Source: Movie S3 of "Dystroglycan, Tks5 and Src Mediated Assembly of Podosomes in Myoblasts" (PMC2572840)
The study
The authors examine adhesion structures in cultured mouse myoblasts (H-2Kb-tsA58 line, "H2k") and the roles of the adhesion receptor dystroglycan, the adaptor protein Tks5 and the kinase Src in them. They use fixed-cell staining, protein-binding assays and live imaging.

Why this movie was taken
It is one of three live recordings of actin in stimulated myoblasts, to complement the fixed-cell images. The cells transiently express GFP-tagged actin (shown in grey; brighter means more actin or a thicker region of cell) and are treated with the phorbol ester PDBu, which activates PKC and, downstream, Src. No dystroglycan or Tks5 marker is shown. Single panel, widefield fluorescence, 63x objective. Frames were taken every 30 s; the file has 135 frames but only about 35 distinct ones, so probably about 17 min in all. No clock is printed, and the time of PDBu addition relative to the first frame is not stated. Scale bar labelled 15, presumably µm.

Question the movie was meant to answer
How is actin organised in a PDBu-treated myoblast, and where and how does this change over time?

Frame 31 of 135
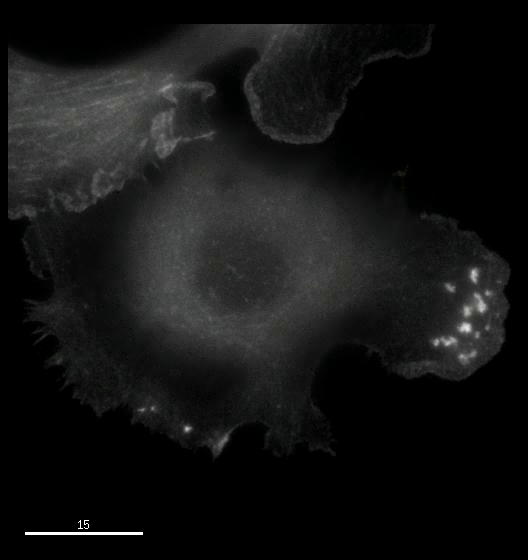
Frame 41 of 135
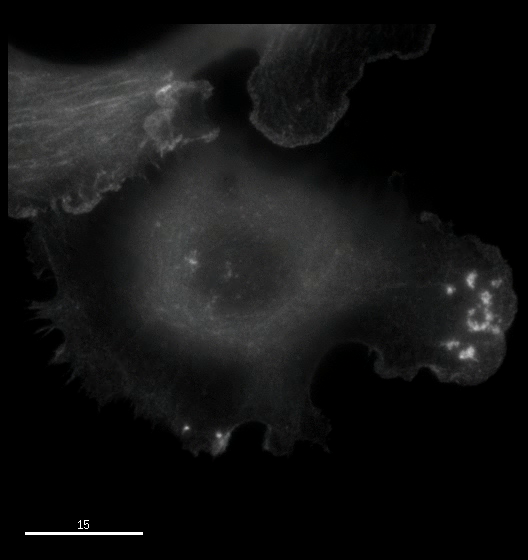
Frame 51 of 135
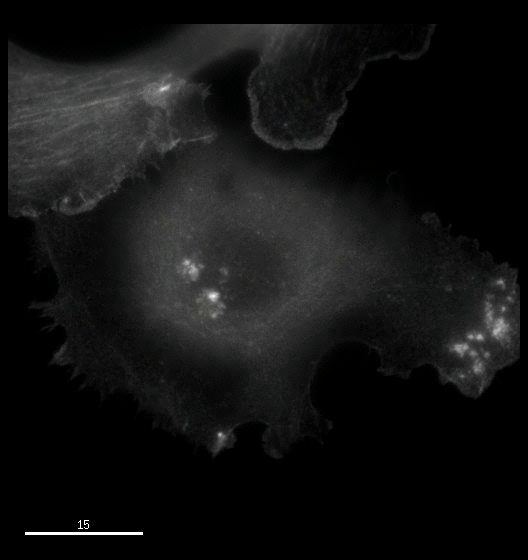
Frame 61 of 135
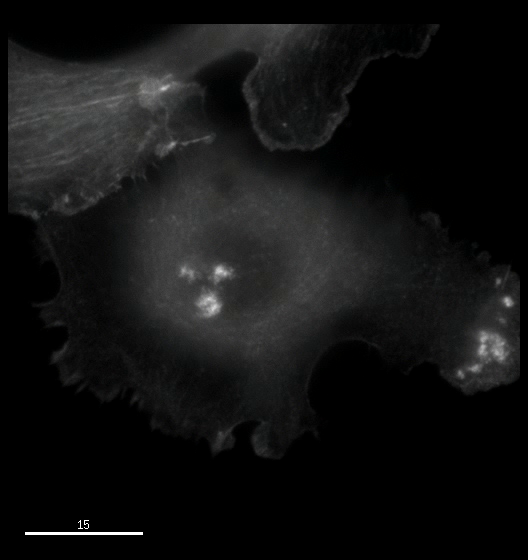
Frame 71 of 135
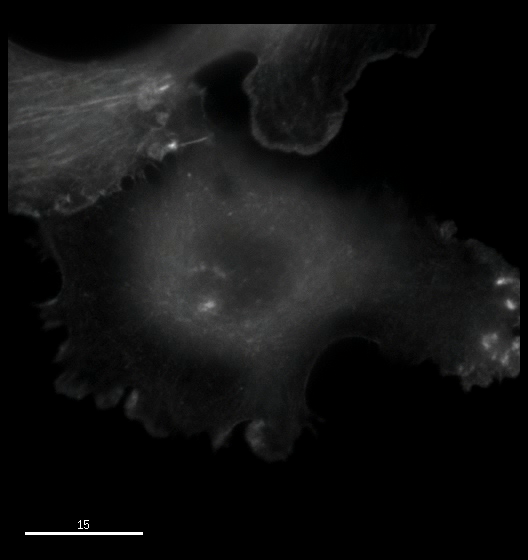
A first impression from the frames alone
Podosome-like clusters assemble de novo beside or under the nucleus, far from any protruding edge. Frames: faint patches appear at about frames 38-41 and grow within 1-2 min into three clusters of small sharp foci, about 2-3 µm wide, over 10 µm from the free margin. They do not arrive by sliding from the lobe. They lie along the nuclear border on the trailing side relative to the advancing lobe. Known: podosomes often form behind leading edges, although central and perinuclear ones are described in other cells. Inference: after PKC stimulation, assembly can be triggered by a local cue at the nuclear border, such as compression by the nucleus, vesicle or microtubule delivery, or loss of contractility there, rather than by new lamellipodial adhesion.

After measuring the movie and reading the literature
Podosome-like actin clusters form under the nucleus
In a phorbol-ester-treated muscle precursor cell, clusters of bright actin dots appear in place under and beside the nucleus, about 16 µm from the cell edge, last a few minutes and then form again nearby; the authors already describe such transient dots beneath the nucleus in this movie's caption.

The observation is right, in one cell. A myoblast whose podosome-like actin dots are at first near its edges builds three clusters of dots beside and under its nucleus. Signal there is low for seven distinct frames, starts to rise at file frame 36 and peaks at frame 61, about 2.5 min later. The clusters are 2-3 µm wide, lie 16-17 µm from the nearest margin, and stay within about 2 µm of where they began. None slides in from the lobe. Faint flickering puncta precede them, so the area was not blank. They fade by frame 76, and a second wave follows on the same side of the nucleus at frames 86-126.

Focus does not explain the growth: sharpness elsewhere varied by about a quarter during the rise, while cluster signal grew 38-fold and the three clusters kept different schedules. The second wave is denser and lies beside a dark hole, so an internal or dorsal actin structure is harder to exclude there.

Movie S2 repeats birth in place, making 2 of 2 cells in which it can be seen; S1 has a central cluster from the start. Placement is biased to the nucleus: 40 of 53 newly seen interior foci in S2 and 21 of 24 in S3 lie within 3 µm of the nuclear outline, against 52% and 41% of the area. These detections are not independent, and 13 and 3 foci lie farther away. In S2 the dots spread over the nuclear footprint, so the border and trailing-side part of the claim is not general.

The best reading is ordinary PDBu-induced podosomes assembling beneath the nucleus without a protruding edge nearby. Podosome identity is inferred from appearance and from the authors' wording. The suggested causes (compression by the nucleus, delivery along microtubules, low contractility) are untested: there is no marker, z-stack, perturbation or unstimulated movie.

The source paper states the core of this in the movie's own caption: transient podosomes 'at the cell periphery or more centrally beneath the nucleus'. It does not report where or how fast they are born in the passages and figures read. Invadopodia gathered under the nucleus are described in melanoma cells, and de novo assembly of podosome rosettes in Src-transformed fibroblasts. An apparent see-saw between edge and centre did not beat a shift test. What is left as new is timing and birth position in two cells, so interest is low.

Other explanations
1) Dorsal ruffles, macropinocytic cups or actin on an internal membrane: about 0.12. For: a dark round hole appears beside the second wave, which is a dense patch rather than dots; one fixed PDBu cell has a bright round actin body at the nucleus. Against: first-wave and S2 foci are small separate dots. 2) Focus change revealing pre-existing foci: about 0.05. For: sharpness of a separate region rose from 2.3 to 4.2 over the first 12 images, and last frames are blurred. Against: from frame 36 to the peak that score varied only between 3.4 and 4.2 while cluster signal rose 38-fold, and the three clusters rose at different times. Focus loss leaves the final disappearance at frame 131 uncertain. 3) Import from the lobe: under 0.03 in S3; no track seen. In S1 the cluster centroid moves about 40 px towards the nucleus, so movement occurs in another cell. 4) Placement unrelated to the nucleus within the cell interior: about 0.15 as a separate question about the bias; two cells only. 5) Spliced frames: under 0.01; frames repeat regularly in fives.

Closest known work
Nearest: PMC2572840 (opened, source): same cells, same transient subnuclear podosomes; left as new are only birth site, timing and a second wave. PMC4377574 (opened): over 80% of invadopodia in A375 melanoma cells lie under or in the immediate vicinity of the nucleus and indent it; Src or microtubule inhibitors remove them and they re-form after washout; differs in being cancer-cell invadopodia. PMC5765046 (opened): de novo assembly of podosome rosettes seen live in Src-transformed fibroblasts, largely within 5 µm of the edge; differs in cell, structure and location. PMC5062568 and PMC10202956 (not opened, abstracts only): collective dynamics of podosome clusters.

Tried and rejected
Edge-centre exchange: central and lobe signals correlate at r = -0.23 (S3) and -0.50 (S2), and their increments at -0.22 and -0.26, all inside circular-shift ranges. Automatic nuclear outline of a check: leaky in S2 and dented by clusters in S3, so its areas, inside fractions and apparent indentation were dropped. Hand ellipse for S2 in a check: found to lie about 20 px too low; replaced in a check by an outline thresholded from frames before the dots (121 µm2), and the earlier count of 93 of 94 became 91 of 94. Trailing-side rule: true of both waves in S3, not of S2. S1 could not test birth. Searches for subnuclear podosomes in muscle cells returned only the source as a direct match.

